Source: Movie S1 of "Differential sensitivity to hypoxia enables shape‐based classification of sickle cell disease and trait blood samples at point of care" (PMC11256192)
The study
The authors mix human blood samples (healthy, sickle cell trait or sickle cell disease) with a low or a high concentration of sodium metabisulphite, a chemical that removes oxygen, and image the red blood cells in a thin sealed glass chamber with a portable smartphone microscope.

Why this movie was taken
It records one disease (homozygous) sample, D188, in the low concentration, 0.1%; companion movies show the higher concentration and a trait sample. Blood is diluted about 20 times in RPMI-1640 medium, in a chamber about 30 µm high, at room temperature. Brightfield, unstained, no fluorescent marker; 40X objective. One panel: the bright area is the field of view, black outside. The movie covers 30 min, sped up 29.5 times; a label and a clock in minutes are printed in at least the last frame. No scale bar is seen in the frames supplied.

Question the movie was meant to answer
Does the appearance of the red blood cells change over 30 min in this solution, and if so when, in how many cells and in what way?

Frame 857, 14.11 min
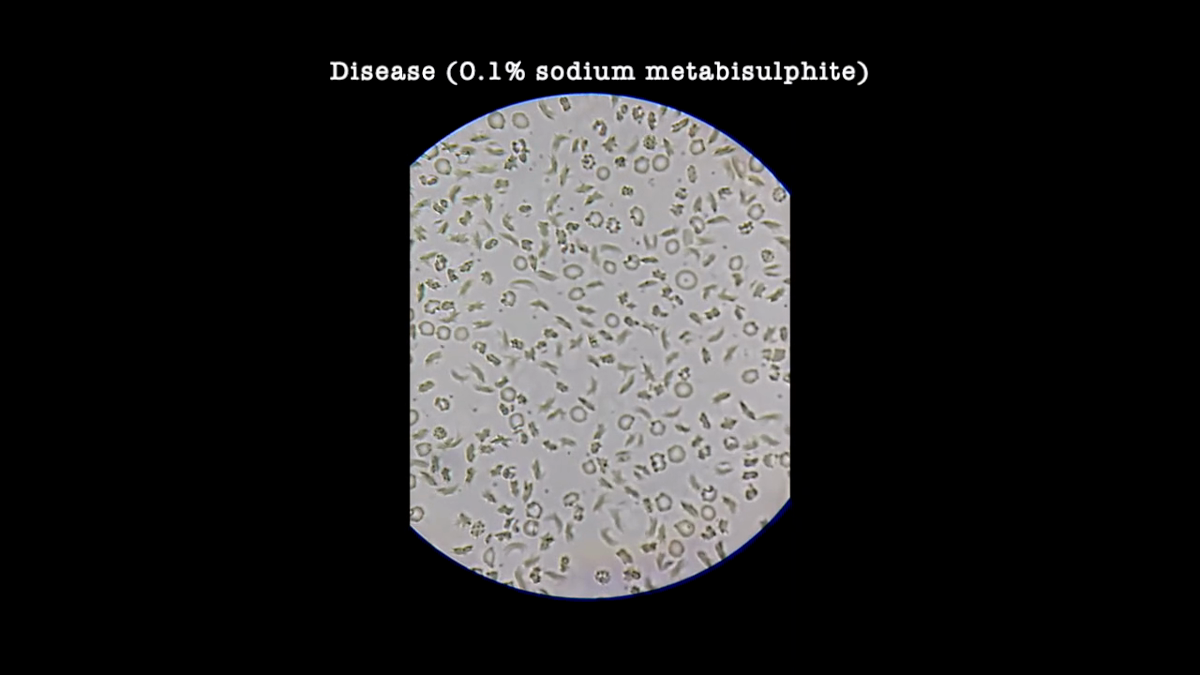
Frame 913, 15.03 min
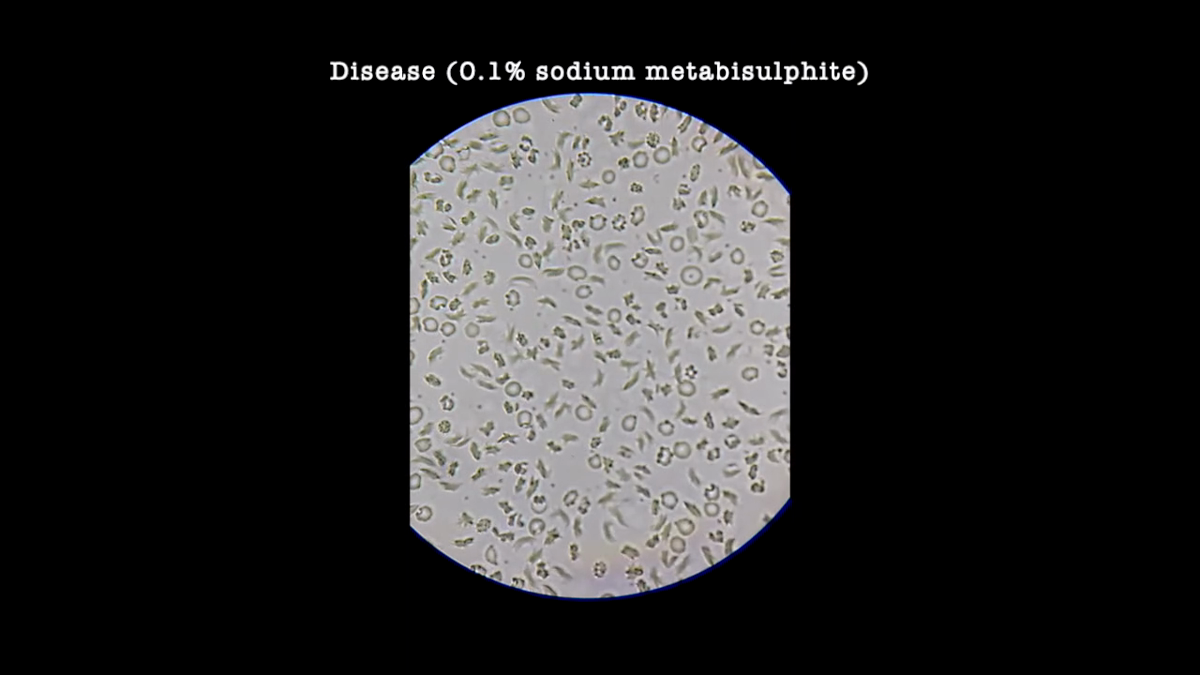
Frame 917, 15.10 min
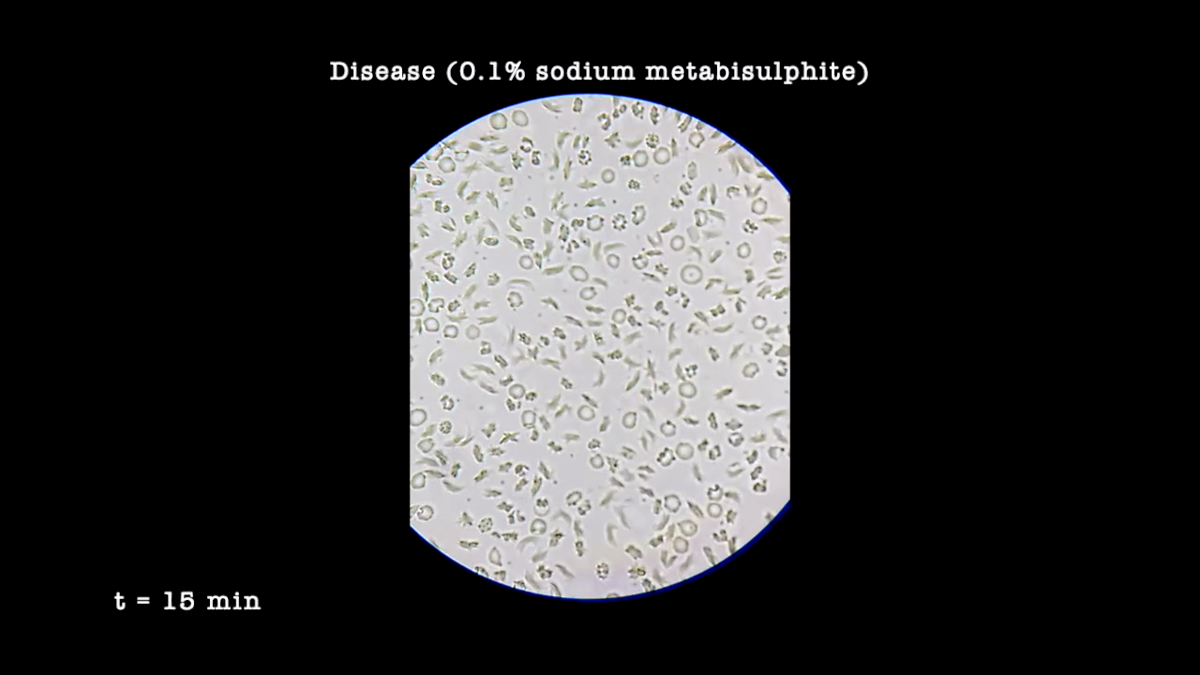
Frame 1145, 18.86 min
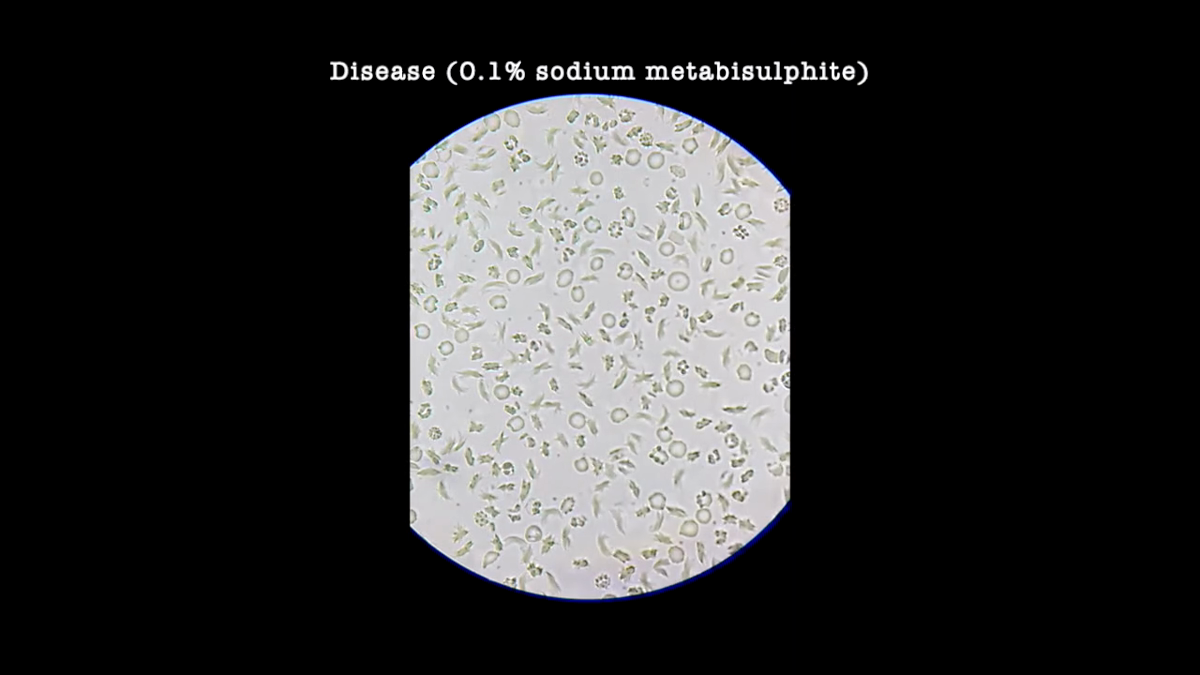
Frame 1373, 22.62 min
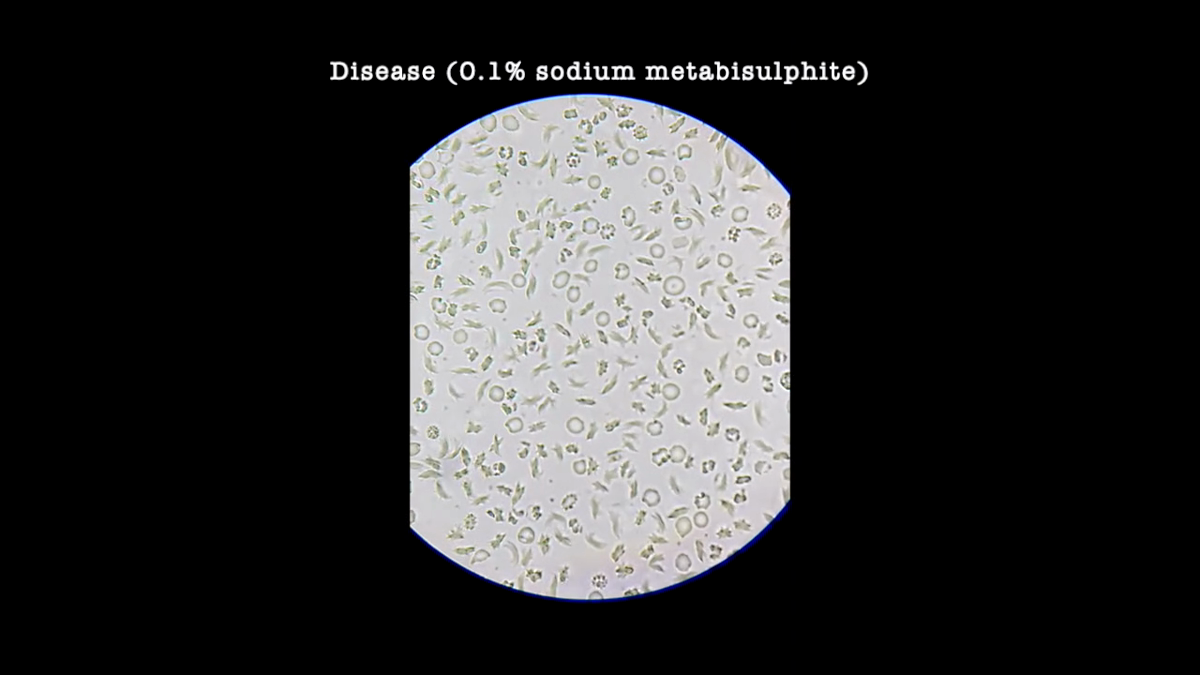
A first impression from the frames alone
Sickling stops at a sharp plateau instead of trailing off, which points to a threshold in the surviving discs rather than just long delay times. Seen: after the main wave (about 7 to 9.5 min) conversions dwindle by 14 min. Over the next 16 min only one clear late collapse was identified, although a few dozen discs remained to respond. Established: the HbS polymerisation delay depends steeply on concentration, and polymer forms only above a solubility that falls as oxygen falls. Inference: a broad spread of delays alone would be expected to give a continuing trickle of conversions. A near-complete halt fits better if the survivors sit below the solubility limit at the oxygen level reached, through residual oxygen, dilute HbS or fetal haemoglobin. Far fewer round discs remain in the 0.3% companion movie of this sample, which suggests much of the resistance is conditional on dose.

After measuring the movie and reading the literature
Sickling stops abruptly, sparing some cells
In one film of sickle cell blood, 18 of 45 intact discs followed from 10.3 minutes collapsed within three minutes, but only 1 of the remaining 27 collapsed over nearly 17 more minutes, which points to a resistant group of cells whose cause is untested.

Three tests that would give a cause were not possible here: oxygen in this chamber, fibres inside the discs, and haemoglobin content of the survivors. What follows is firm for what is seen and open for why.

When sickle blood loses oxygen, haemoglobin S forms fibres and cells collapse from discs into crescents or ragged shapes. The first reader said collapse in this movie stops sharply and leaves a few dozen discs. That is confirmed. Smooth discs in view fall from about 158 at 3-4 min to 33 at 12-13 min, then stay at 32-38 to the end. Following cells rules out a balance of losses and arrivals: of 45 discs at 10.3 min, 18 collapsed by 13.3 min, 1 of the remaining 27 collapsed at 19.5 min, and 26 remained. The rate fell about 72-fold, with the cut at 13.3 min chosen afterwards. The clip's focus and brightness steps fall at other times.

Four single-population delay models predict 20-39 late collapses; a resistant fraction of about 14% improves all four. So one broad spread of delays is rejected for this field. Threshold and very long delay in a subgroup are not separated, so the first reader's contrast is only partly supported.

A simple oxygen floor is not obvious: the paper's curve for this dose falls from about 31% at the halt to about 2% at 30 min. If it holds in the chamber, survivors resisted a growing drive, favouring an intrinsic difference such as fetal haemoglobin. Several results go against that. Survivors match converters in starting size and darkness. The same blood at 0.3% ends with discs at 1.9% of objects against 11.2% here, so resistance is not fixed. The oxygen curve was described for RPMI-1640 and may not apply with cells. The trait 0.1% movie does not flatten, and no companion movie was tracked cell by cell.

The paper reports endpoints, 82% sickled at 0.1% and 88% at 0.3% (Fig 2d), and no time course beyond the first cell in what I read; Figures 1 and 3-6 were read as captions only. The nearest paper opened, PMC3832362, filmed metabisulfite sickling of cultured cells for 30 min and found 53% sickled with a median of 8.5 min. What remains new is the size of the hazard drop in one native sample and its dose contrast: a new case of a known behaviour, from one sample and one field per dose.

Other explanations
(1) Residual oxygen or another dose-dependent limit in the chamber (the first reader's first mechanism): about 35%. For: the dose difference; the published curve is described as oxygen in RPMI-1640 and may not hold with cells in a sealed chamber. Against: that curve falls to near zero at both doses. Acidity also differs with dose (pH 6.05 vs 5.83).
(2) Polymer present without shape change: about 15%. Brightfield cannot tell; some survivors are angular, but many were so early in the movie.
(3) Other, about 5%.
Cutting across these: threshold versus very long delay in a subgroup. The film cannot separate them, and the single collapse at 19.5 min shows that not every late disc was immune. This is the main flaw in the first reader's wording.
Rejected: conversions balanced by arrivals (tracking); one broad delay distribution, for the four families tried at a fixed time scale. A model with changing oxygen was not fitted.

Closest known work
Nearest: PMC3832362 (opened at keyword passages). Metabisulfite-induced sickling filmed for 30 min, each cell scored as an event and compared by a survival test; 53.2% of control cells sickled, median 8.5 min, and the authors note that not all cells sickle in metabisulfite. Same: assay type, duration, similar timing, residual unsickled fraction. Differs: cultured bone-marrow-derived cells; no test for a non-converting fraction and no dose comparison in the passages read. Left as new: the size of the hazard drop in one native blood sample, and the dose contrast in counts.
PMC5367819 (opened at passages): splits patient cells into hypoxia-affected and unaffected; 3-39% sickled, by density and treatment. Differs: transient hypoxia, modelling.
PMC11008125 (opened at passages): sickled fraction against time over 120 s, gas-controlled drug test.
PMC10511721 and PMC7334536 (not opened; listings): fetal haemoglobin in single cells, and oxygen control of fibre formation.

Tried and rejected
Size or darkness as a predictor of survival: no difference, p=0.73 and 0.93. Clustering of survivors: none detected, p=0.155. Automated late conversions (13-27 min): in the montages mostly track swaps, edge cells or cells already ragged, so replaced by scoring by eye. Tracking at 0.3%: links lost after a jump, so counts only. Fisher test in a check (p=0.0016) mixes tracked survivors with object counts and is replaced by the like-for-like fractions of a check. Searches for a plateau or cure-fraction analysis of metabisulphite sickling: none seen in open titles and abstracts; classic haematology papers are largely outside that collection.

